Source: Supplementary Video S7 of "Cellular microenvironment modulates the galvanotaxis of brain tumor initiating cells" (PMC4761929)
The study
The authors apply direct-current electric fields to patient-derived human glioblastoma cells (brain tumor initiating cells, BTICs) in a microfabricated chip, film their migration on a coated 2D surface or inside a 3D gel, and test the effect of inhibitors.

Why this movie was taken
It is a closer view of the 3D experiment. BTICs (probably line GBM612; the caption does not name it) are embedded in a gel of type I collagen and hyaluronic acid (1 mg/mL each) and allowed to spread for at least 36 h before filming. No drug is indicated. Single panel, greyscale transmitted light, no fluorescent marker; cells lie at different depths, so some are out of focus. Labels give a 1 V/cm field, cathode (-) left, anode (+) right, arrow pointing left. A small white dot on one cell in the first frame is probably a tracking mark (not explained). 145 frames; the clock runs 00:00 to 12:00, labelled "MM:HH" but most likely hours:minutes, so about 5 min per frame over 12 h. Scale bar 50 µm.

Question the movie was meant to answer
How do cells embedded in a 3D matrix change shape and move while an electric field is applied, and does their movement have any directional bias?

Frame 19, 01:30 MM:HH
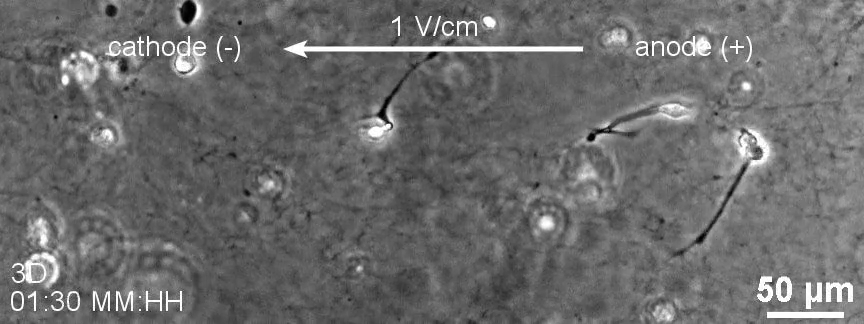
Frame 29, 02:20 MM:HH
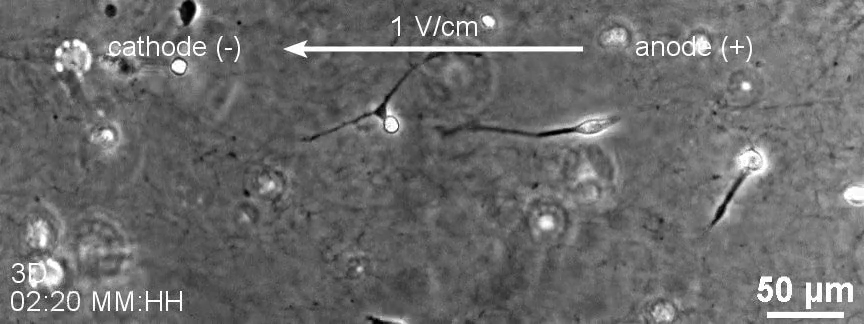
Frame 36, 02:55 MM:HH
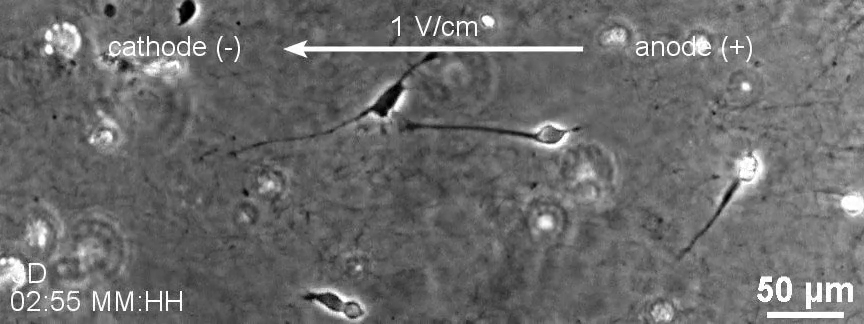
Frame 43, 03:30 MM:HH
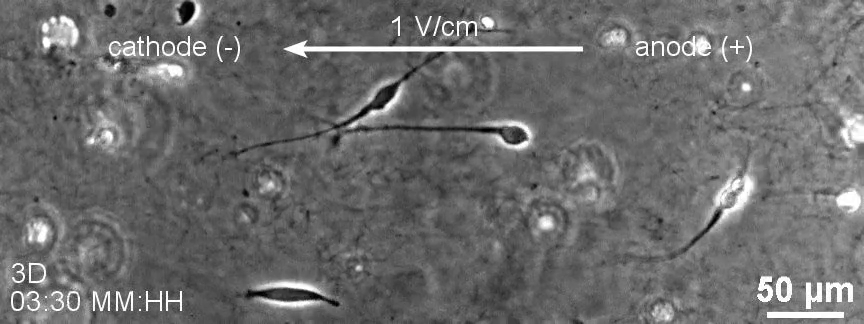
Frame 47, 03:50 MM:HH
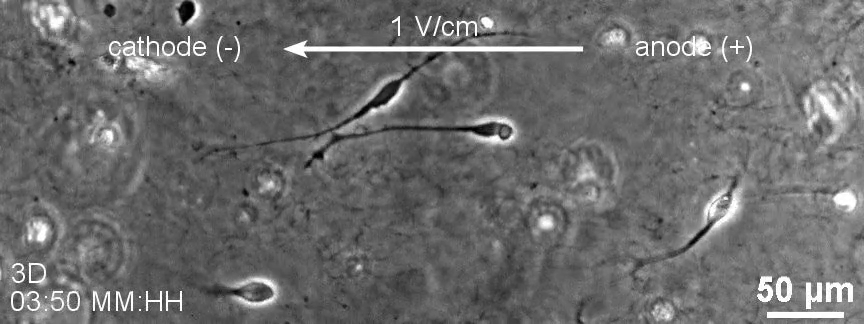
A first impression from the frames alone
Later cells converge on the site and early path of a cell that left about nine hours before. Seen: after the leading cell departs, a small group of dark specks with fine lines stays visible where its body and process base had been, and persists for hours. At about 09:55 the spindle's thick front and the round cell's process both reach these specks from opposite sides. By 10:15-10:45 the spindle has turned almost at right angles and sends its process cathodeward along roughly the line held by the leader's process at 00:00-00:20, before diverging from it. Known: invading cells can leave remodelled fibres, tunnels or membrane residue that later cells follow. Inference: the first cell may have left a lasting track, so part of the cathodal bias of later cells could be inherited from the path rather than read from the field. The specks may instead be gel structure that the leader's halo hid at the start, and two cells converging could be chance.

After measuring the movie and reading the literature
Later tumour cells meet at an old spot
In one event in one movie, two brain tumour cells in a gel reached a spot that another cell had left about nine hours before, but nothing shows that they followed a track, and in three movies late arrivals retraced paths left four or more hours earlier no more often than chance.

A glioblastoma cell near the anode leaves its place in the first hour; about nine hours later two other cells send their fronts there. Did the first leave a track that the others followed? The tests that would decide this, a collagen image, a membrane label, depth and field reversal, cannot be made from these movies. The one that can, overlap with shifted tracks, does not support it.

The convergence is seen: one event, two late cells, one movie. After removing a 5-pixel drift, the spindle cell comes from above and the round cell's process from the lower right; both reach a group of dark specks at 09:45-10:00, and soon both tips lie at a further speck towards the cathode. The specks last for hours.

That the first cell left them is not shown. Three of the four specks examined, and a fine line, are visible while that cell is still present. None can be shown to predate it, since the cells had at least 36 hours in the gel before filming.

The late cells reach the place off the old path. The spindle approaches at 72 degrees to the field, turns to -8 and later -28 degrees, while the leader's process had bent the other way. Up to 40% of late process pixels then lie within 1.5 µm of the old path, about twice the shifted copies; in 5 of 29 frames 4% or fewer of shifts do as well. This goes against my reading, but it comes from two cells in consecutive frames.

Across each movie, overlap with places empty for at least four hours is 0.183 against 0.163 by chance here, 0.071 against 0.069 in the wider 3D movie, and 0.165 against 0.188 with PI3K inhibitor. At two hours the wider movie is above chance, 0.146 against 0.089; I suspect the same cells re-extending but did not track them. Artificial followers raise the four-hour measure to 1.6-1.9 times chance, so common following would have shown, while a single case could be missed.

The paper does not mention path reuse; its figure shows almost no directedness without a field. Lasting footprints that guide cells are already published.

I favour a chance meeting at about 65%, a pre-existing node that catches passing processes at 20%, contact between the late cells at 8% and a true inherited track at 7%. The mechanism is untested. What remains is one fixed node that three processes touched and two bent at.

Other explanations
1. A fixed gel node (fibre crossing or adhesive site) that catches any passing process, about 20%. For: N stays put for about 8.6 h and three processes touch it; it moved about 5 px in y while the leader's process lay across it in frames 1-5, when references moved 1 px or less. Against: 1 site, no untouched-node control, and phase contrast cannot tell fibre from residue.
2. Track or residue made by the leader that steered the two late cells, about 7%. For: specks last at the vacated place; local overlap is raised in frames 129-139; such memory is published for other cells. Against: three of four specks visible before the leader left; approach off the path; overlap at chance in 3 of 3 movies at >=4 h.
3. Contact between the two late cells, whose tips meet at N in frames 124-130, about 8%; not tested.
4. Different depths (compatible with any of these). Leader process contrast 25-39 grey levels, round process 38-52, spindle 113-132; contrast also depends on thickness, so depth is untested.
5. Drift or repeated frames: excluded (smallest frame-to-frame difference 1.2 grey levels).

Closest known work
Nearest opened: PMC8257581. MDCK cells on 1D/2D patterns leave long-lived footprints that steer later movement, tested with conditioned substrates. Same idea; differs in being 2D, epithelial and without a field.
PMC10431708 (opened): fibroblasts leave membranous tracks, also along their path in 3D collagen, that cancer cells adhere to and follow. Same idea; differs in track maker and in having a membrane label.
PMC9498326 (opened): patient glioma cells in 3D collagen under a field move to the anode; same kind of experiment, opposite direction, no path reuse in the passages read.
Abstracts only: PMC7552779 (fibronectin tracks in fibrin used by other cells), PMC9110550 and PMC10980809 (channels and microinterfaces), PMC6441013 (glioblastoma aggregates).
Left as new: nothing established; only one unexplained meeting of three cells at one node, in a glioblastoma gel under a field.

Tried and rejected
Drift script failed, then mishandled colour frames and gave blank panels; both replaced by a check. A combined overlap script returned nothing and was split. The S6 excess at >=2 h is reported as adverse and not explained by a test. Local overlap of 5 of 29 frames was not taken as evidence of following. Limits: 24 shifts of 15-35 µm share structure, so the null is a guide and not an exact p value; masks include debris rings and miss the leader in frame 3, which lowers local overlap. An earlier wording that other specks were of comparable depth was wrong and is removed. Source text was read before all measurements were done.

